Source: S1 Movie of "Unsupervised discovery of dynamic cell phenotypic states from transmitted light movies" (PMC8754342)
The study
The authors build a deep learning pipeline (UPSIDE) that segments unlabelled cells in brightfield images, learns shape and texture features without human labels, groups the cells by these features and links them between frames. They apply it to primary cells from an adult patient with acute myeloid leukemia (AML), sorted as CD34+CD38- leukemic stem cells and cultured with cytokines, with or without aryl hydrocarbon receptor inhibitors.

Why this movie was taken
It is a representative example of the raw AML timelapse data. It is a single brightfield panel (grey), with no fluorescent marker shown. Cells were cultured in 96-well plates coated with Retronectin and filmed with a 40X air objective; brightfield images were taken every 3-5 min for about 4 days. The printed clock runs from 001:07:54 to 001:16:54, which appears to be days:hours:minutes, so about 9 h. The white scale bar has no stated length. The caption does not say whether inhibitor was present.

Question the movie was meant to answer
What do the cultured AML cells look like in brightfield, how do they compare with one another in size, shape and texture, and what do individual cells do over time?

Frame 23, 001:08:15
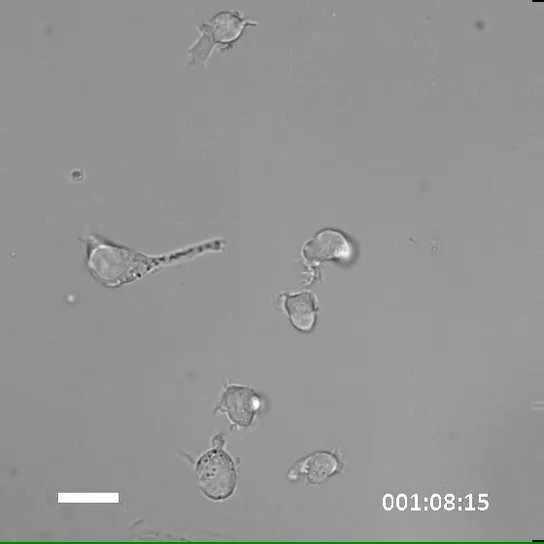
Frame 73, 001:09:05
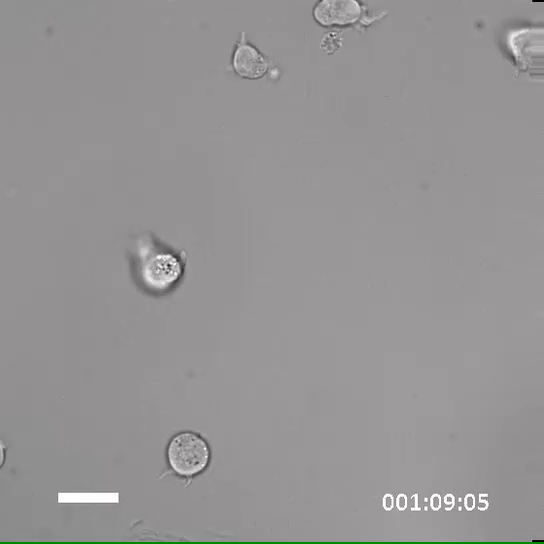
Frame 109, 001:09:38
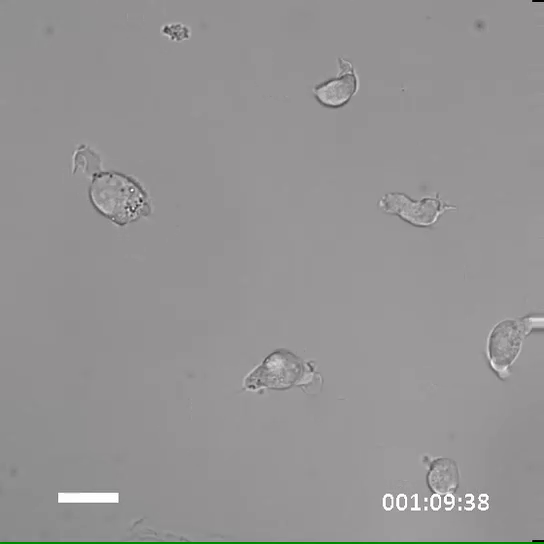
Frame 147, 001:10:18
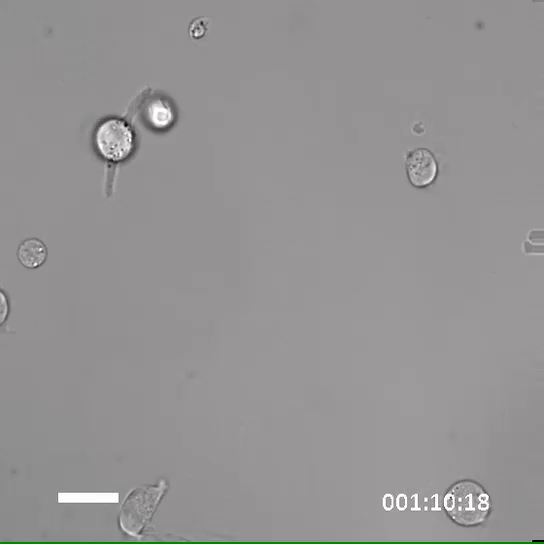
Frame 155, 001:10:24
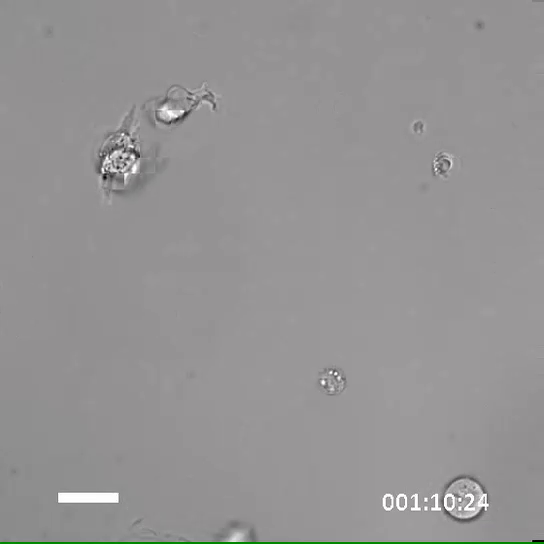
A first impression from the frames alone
Loose bodies drift in nearly the same direction for about seven hours, suggesting a steady near-surface flow or a tilted floor. Seen: when bodies are matched by appearance between contact-sheet frames, most move toward the lower right at a similar angle (about 0.4-0.7 units down per unit across). Estimated speed is about 0.4-0.9 scale-bar lengths per minute. The notes recorded flow locally, but not that its direction persists. Many bodies are in focus, so they probably travel close to the Retronectin. Inference: thermal or evaporation-driven convection, or rolling on a slightly tilted plate. Either would add a directional force and carry soluble factors one way, which could bias shape and speed features in a pipeline that treats cells as undisturbed. Matches across gaps are uncertain, and one body at 08:15-08:21 may move almost horizontally.

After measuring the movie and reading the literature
Debris drifts one way; some fast cells follow
In one field of a leukemia-cell culture, 19 of 19 tracked pieces of loose debris drift the same way over about eight and a half hours, probably carried by moving fluid; most cell steps show no common direction, but the longest ones lean the same way as the debris.

What cannot be settled comes first: this is one field with one image per 3 min and no beads, height, tilt or temperature record, so the cause of the drift is inferred.

The drift itself is real. Working with the distinct scenes, I followed 19 loose bodies from 08:15 to 16:42. All 19, and all 70 of their steps, go right and down. The mean heading is 25.5 deg below horizontal, circular SD 4.8 deg, and the median speed 0.61 bars/min. These tracks were chosen by eye, but a linker with no preferred direction agrees in 41 of 49 moving links; the 8 others, viewed, look like cut-off cells or swaps. A particle stuck to the floor stays put, so the camera is not moving.

A tilted floor should make large bodies roll much faster than small ones. Speed hardly changes with size (slopes -0.08 to 0.28, not 2). The same numbers also fall below the slope of 1 expected for spheres touching the floor in simple shear, so that version of flow is not confirmed. Fluid carriage in some form remains the best account; whether it is steady convection or a push each time the stage moves is open. Evidence from tiny specks is weak.

Does it move cells? Over 585 cell steps, headings are not significantly directional and the mean push is 2.6 px/step (CI 0.2-4.9), about 2% of debris speed. Elongated cells show none. Against a simple all-clear, the 78 longest steps lean downstream by 21.5 px (CI 6.7-35.7): 25 of 78 lie within 30 deg of the flow, 7 of 78 within 30 deg of upstream. Most displayed pairs look like the same smaller, often roundish cell, so weakly attached cells are probably swept along. This test was chosen afterwards, steps repeat within cells, and link errors remain possible. Shape shows no clear alignment with the flow. The reader's worry thus has partial support for the fast tail of speed, not for shape.

The paper removes debris and reports scalar speed; I found no mention of drift or heading. The nearest papers opened concern stage drift or engineered flow. Passive movement of medium is ordinary; what is left is a measured case and a caution about the longest cell steps in this field.

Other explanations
1. Tilted floor with sedimenting debris rolling (about 10%). For: fixed direction. Against: weak size dependence; a rough Stokes estimate needs a tilt of order 10 deg. Caveat: density may vary among bodies.
2. Per-cycle push from stage shuttling (about 35%, inside fluid carriage). For: 96-well plate, one image per 3 min; it would not need speed to scale with size. Against: nothing decisive; one image per cycle cannot separate it from steady flow.
3. Camera or registration drift (<1%). Against: stuck particle and floor marks stay.
4. Wrong matches between bodies (<1% for the main result). Against: scene-by-scene tracks, unforced linker and scrambled pairs.
5. Active movement of small bodies (<2%). Against: straightness 0.98-1.00, one heading.
6. Flow inflates cell speed (the reader's pipeline concern). For: long steps lean downstream, 25 vs 7 of 78. Against: whole population about 2% of debris speed, elongated cells none. About 55% that it adds to the fast tail in this field; about 10% that it changes the paper's averages. Effect on shape: not supported. Chemical carriage: untested.

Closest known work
Nearest opened: PMC11355451 (passages), registration for bright-field time-lapse where the stage moves between samples. Same: spurious shared displacement in multi-sample imaging. Differs: stage or image drift, not fluid carriage.
PMC7231302 (passages): flow-free chambers for Jurkat chemotaxis because flow shears cells and changes soluble factors. Same concern; differs: engineered device.
PMC3150375 (passages): deliberate perfusion, about 3e-3 dyn/cm2, removes paracrine factors. Differs: engineered flow.
PMC8754342 (passages and figures): same movie, no report of drift.
Ten searches found no paper measuring debris drift over attached cells in a static well. Left as new: only the numbers for this field, including the downstream lean of the longest cell steps. That wells convect or slosh is general knowledge, not taken from a paper opened here.

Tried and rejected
My first reading, that cell movement carries at most a 2% imprint, was too broad: it holds for the average, not for steps above 60 px. Round cells alone: 4.0 px/step, CI -0.8 to 13.8, n 61, inconclusive; small cells 5.0, CI -1.3 to 10.8, n 208; away from the resident cells 1.1, CI -2.4 to 5.1, n 338. Cell-shape axis: weak preference at 37-75 deg (R 0.13-0.20, p 9e-4 to 0.04), not 25 deg, repeated measures of the same cells. Bright lifted lobes: R 0.05 away from the resident cells, R 0.30 at 104 deg near them, not the flow direction. A cell control at lag 20, radius 60 px gave p 1e-3, so small p values for cell headings need care. Speed against position: rho 0.18, p 0.14. Steady versus per-cycle movement could not be separated.

